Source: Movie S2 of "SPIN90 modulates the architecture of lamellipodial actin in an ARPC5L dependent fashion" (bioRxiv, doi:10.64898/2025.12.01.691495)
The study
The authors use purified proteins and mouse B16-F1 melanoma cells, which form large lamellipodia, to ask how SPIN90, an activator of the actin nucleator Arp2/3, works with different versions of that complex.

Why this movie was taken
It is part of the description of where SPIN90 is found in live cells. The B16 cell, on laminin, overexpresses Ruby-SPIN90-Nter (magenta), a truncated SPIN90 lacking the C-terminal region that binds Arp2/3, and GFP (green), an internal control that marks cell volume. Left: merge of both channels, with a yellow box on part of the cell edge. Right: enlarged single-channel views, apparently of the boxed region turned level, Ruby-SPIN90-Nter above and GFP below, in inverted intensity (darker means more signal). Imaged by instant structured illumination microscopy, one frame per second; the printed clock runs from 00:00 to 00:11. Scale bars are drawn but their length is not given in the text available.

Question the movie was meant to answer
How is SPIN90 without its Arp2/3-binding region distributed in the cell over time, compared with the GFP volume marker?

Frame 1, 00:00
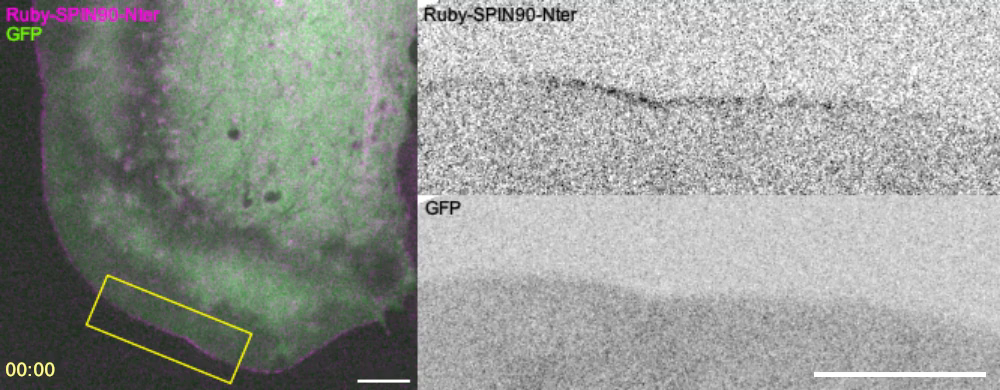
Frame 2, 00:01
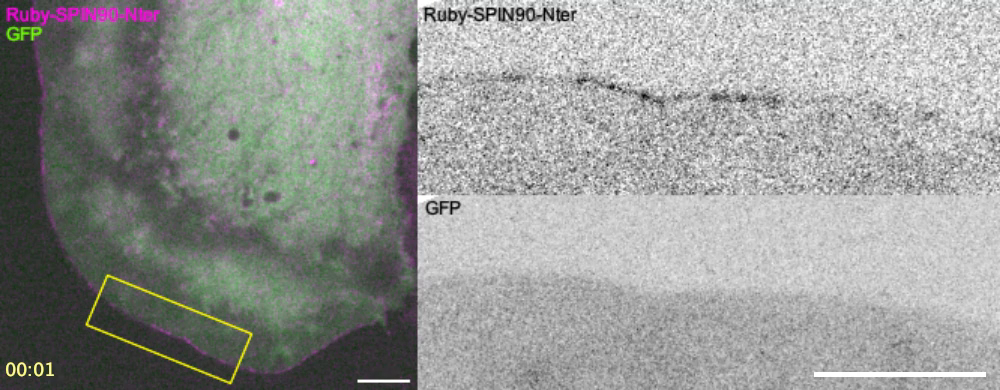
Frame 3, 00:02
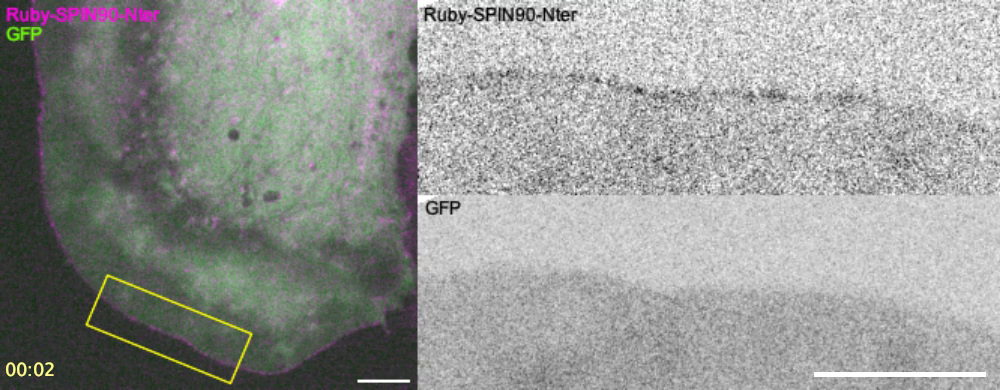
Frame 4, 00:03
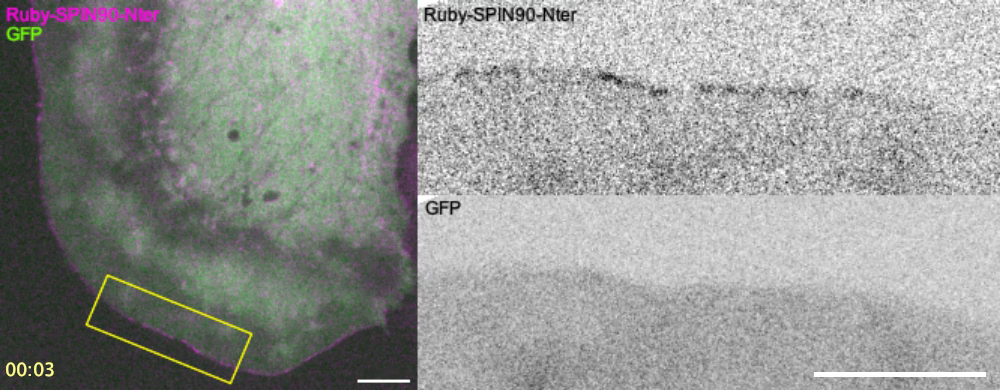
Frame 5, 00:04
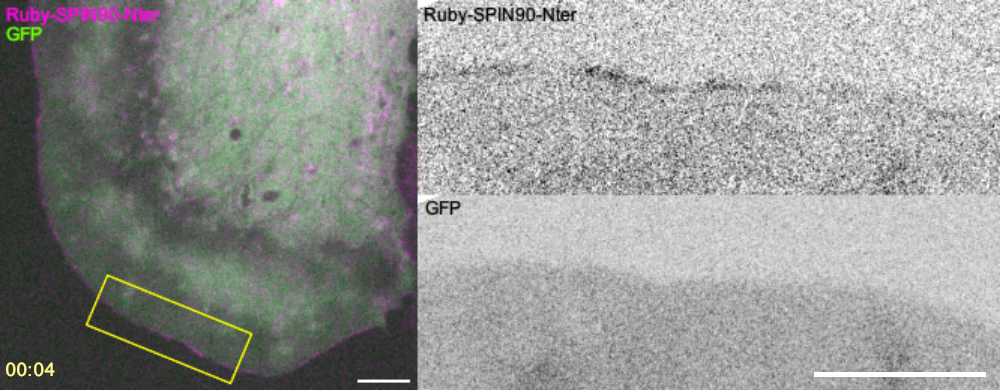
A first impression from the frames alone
Truncated SPIN90 stays enriched at one concave bend while the patches inside it keep changing. Seen: the fragment is on average densest on the flank and base of this bend, and the enrichment travels outward with the edge. Individual dense spots move up or down the flank, merge into a streak or fade from one second to the next. GFP has no matching line. Inference: the bend may hold a lasting pool of binding sites, such as a curvature-sensing or clustered membrane partner, occupied by rapidly exchanging molecules. The fragment lacks the Arp2/3-binding region, so its own direct Arp2/3 binding cannot explain this. There is only one such bend, so a general preference for inward curvature is not shown. A steeper or folded membrane seen edge-on could also raise the signal.

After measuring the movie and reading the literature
Truncated SPIN90 lingers at one edge step
In one crawling melanoma cell (1 bend, 12 of 12 frames) a SPIN90 fragment without its Arp2/3-binding region stays about twice as concentrated on one small step of the advancing edge, but a second cell gives no sign of a general liking for inward curves, and why the step is rich is untested.

What is missing comes first: no membrane dye, no partner protein and no exchange measurement exist in these movies, and the effect was seen at one bend in one cell. Cause and mechanism are therefore untested.

The N-terminal half of SPIN90 lines the leading edge of B16 cells. The first reader saw it densest on one inward bend and suggested a curvature-linked pool with rapid exchange.

The dense stretch is real. With the edge traced in GFP, a 2.2-um stretch over the slope of the bend carries twice the rim signal of its surroundings in 12 of 12 frames. A window picked in the first six frames is still nearly twice the average in the last six, and random shifting never reproduces it. It advances with the edge at a fixed lateral place. GFP shows nothing similar.

A preference for inward curvature is not supported. Signal is as strong on the outward-curved shoulder as in the inward-curved base. The step loses over half its height while enrichment falls about 15%, though a weak link with height remains possible (rho 0.52, p=0.08). In Movie S4, one other cell, signal rises from inward to outward curvature and the deepest notch is below the median in 15 of 15 frames. That contour comes from Ruby itself, which favours outward curvature, so only a strong inward preference is argued against. In the reader's favour, small steps look labelled in S4 frames 1 and 3, and one flank of Movie S1 has the highest Ruby minus GFP.

Moving or merging spots are not established: small patches have no memory from second to second, and their excess variance resembles the rest of the rim.

The most economical reading is a locally rich patch of leading-edge machinery that happens to lie on a step. Against chance, its stability is exceptional: comparable patches in S4 fade within seconds. A fold, or recruitment to a flattening step, remains possible.

The source paper reports the rim enrichment and absence of rearward flow. Fig. 3B displays this bend without comment and plots one ratio per cell. The nearest paper opened proposes that WAVE enriches on saddle-shaped, lagging edge. What is left as new is one lasting patch of a SPIN90 fragment on one step. Deciding its meaning needs WAVE, IRSp53 and a membrane dye across many bends.

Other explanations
1. More membrane or a vertical fold at the step (about 20%). Needed test: membrane dye; not available. For: GFP cannot report membrane. Against: slope adds 2.3%, no GFP change, deep S4 notch dim.
2. Enrichment on a lagging, flattening step, as proposed for WAVE (about 20%). Needed test: several flattening steps with WAVE or IRSp53; 1 event here. For: the step flattens (20 to 8 px), the lower side is faster (0.10-0.11 against 0.08-0.09 um/s), patch unusually stable. Against: not centred on the concave base; not seen in S4.
3. General inward-curvature sensing (about 5%). Against: S4 without notch, excess 25 at -0.8 to -0.4 per um, 34 near zero, 44 at +0.4 to +0.8; mild concavity (33) equals flat (34). Limits: the contour comes from Ruby, which favours convexity; a first segmentation gave only r=0.10 and low values at both curvature extremes; 1 cell. For, weakly: the S1 right flank bin (x 329-376) has the highest Ruby minus GFP of ten (26 against 8-22).
4. Noise or choice of the brightest stretch: rejected for the lasting enrichment, not for the second-to-second changes.

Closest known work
Nearest opened: PMC8185649 (matching passages). WAVE complex, including in B16F10 cells, forms rings at saddle-shaped membrane; it is proposed to enrich at and straighten lagging lamellipodial edge, and enriches on flattening parts of closing holes (n=3); it recruits IRSp53. Same: a leading-edge protein tied to lagging or flattening edge. Different: not SPIN90, membrane control used, our signal not centred on the concave part. Left as new: only that SPIN90's N-terminal fragment formed one lasting rich patch on one step.
Opened: PMC12618257 (matching passages): SPIN90 structure and Nck binding; residues 274-376 described as essential for Arp2/3 activation. The fragment is 1-371 and keeps most of that linker, so its loss of Arp2/3 binding rests on the source paper.
Abstracts only: PMC4634128 (IRSp53 I-BAR and negative curvature), PMC10152144 (SPIN90-Arp2/3 biochemistry), PMC7239657 (Ena/VASP loss and lamellipodia). The SPIN90-IRSp53 ruffling paper recalled from memory was not returned, so that link is untested.

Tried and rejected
First S4, S3 and S1 contours from thresholded Ruby: S3 and S1 traces cut into the cell and are not used; S4 was redone. Whole-edge analysis of the Movie S2 merge failed because the yellow box covers the edge; its r=0.99 persistence is the drawn box and is discarded. S1 column-wise trace: Ruby and GFP give the same weak curvature trend (rho 0.14, 0.18), so no Ruby-specific effect; the trace hits the search limit at the top, so weak either way. S2 rim against local speed (rho 0.27) treats correlated bins as independent and is confounded by the flank. Time-mean S2 rim against slope, curvature and speed along the whole inset: r -0.03, -0.13, 0.15, no relation.

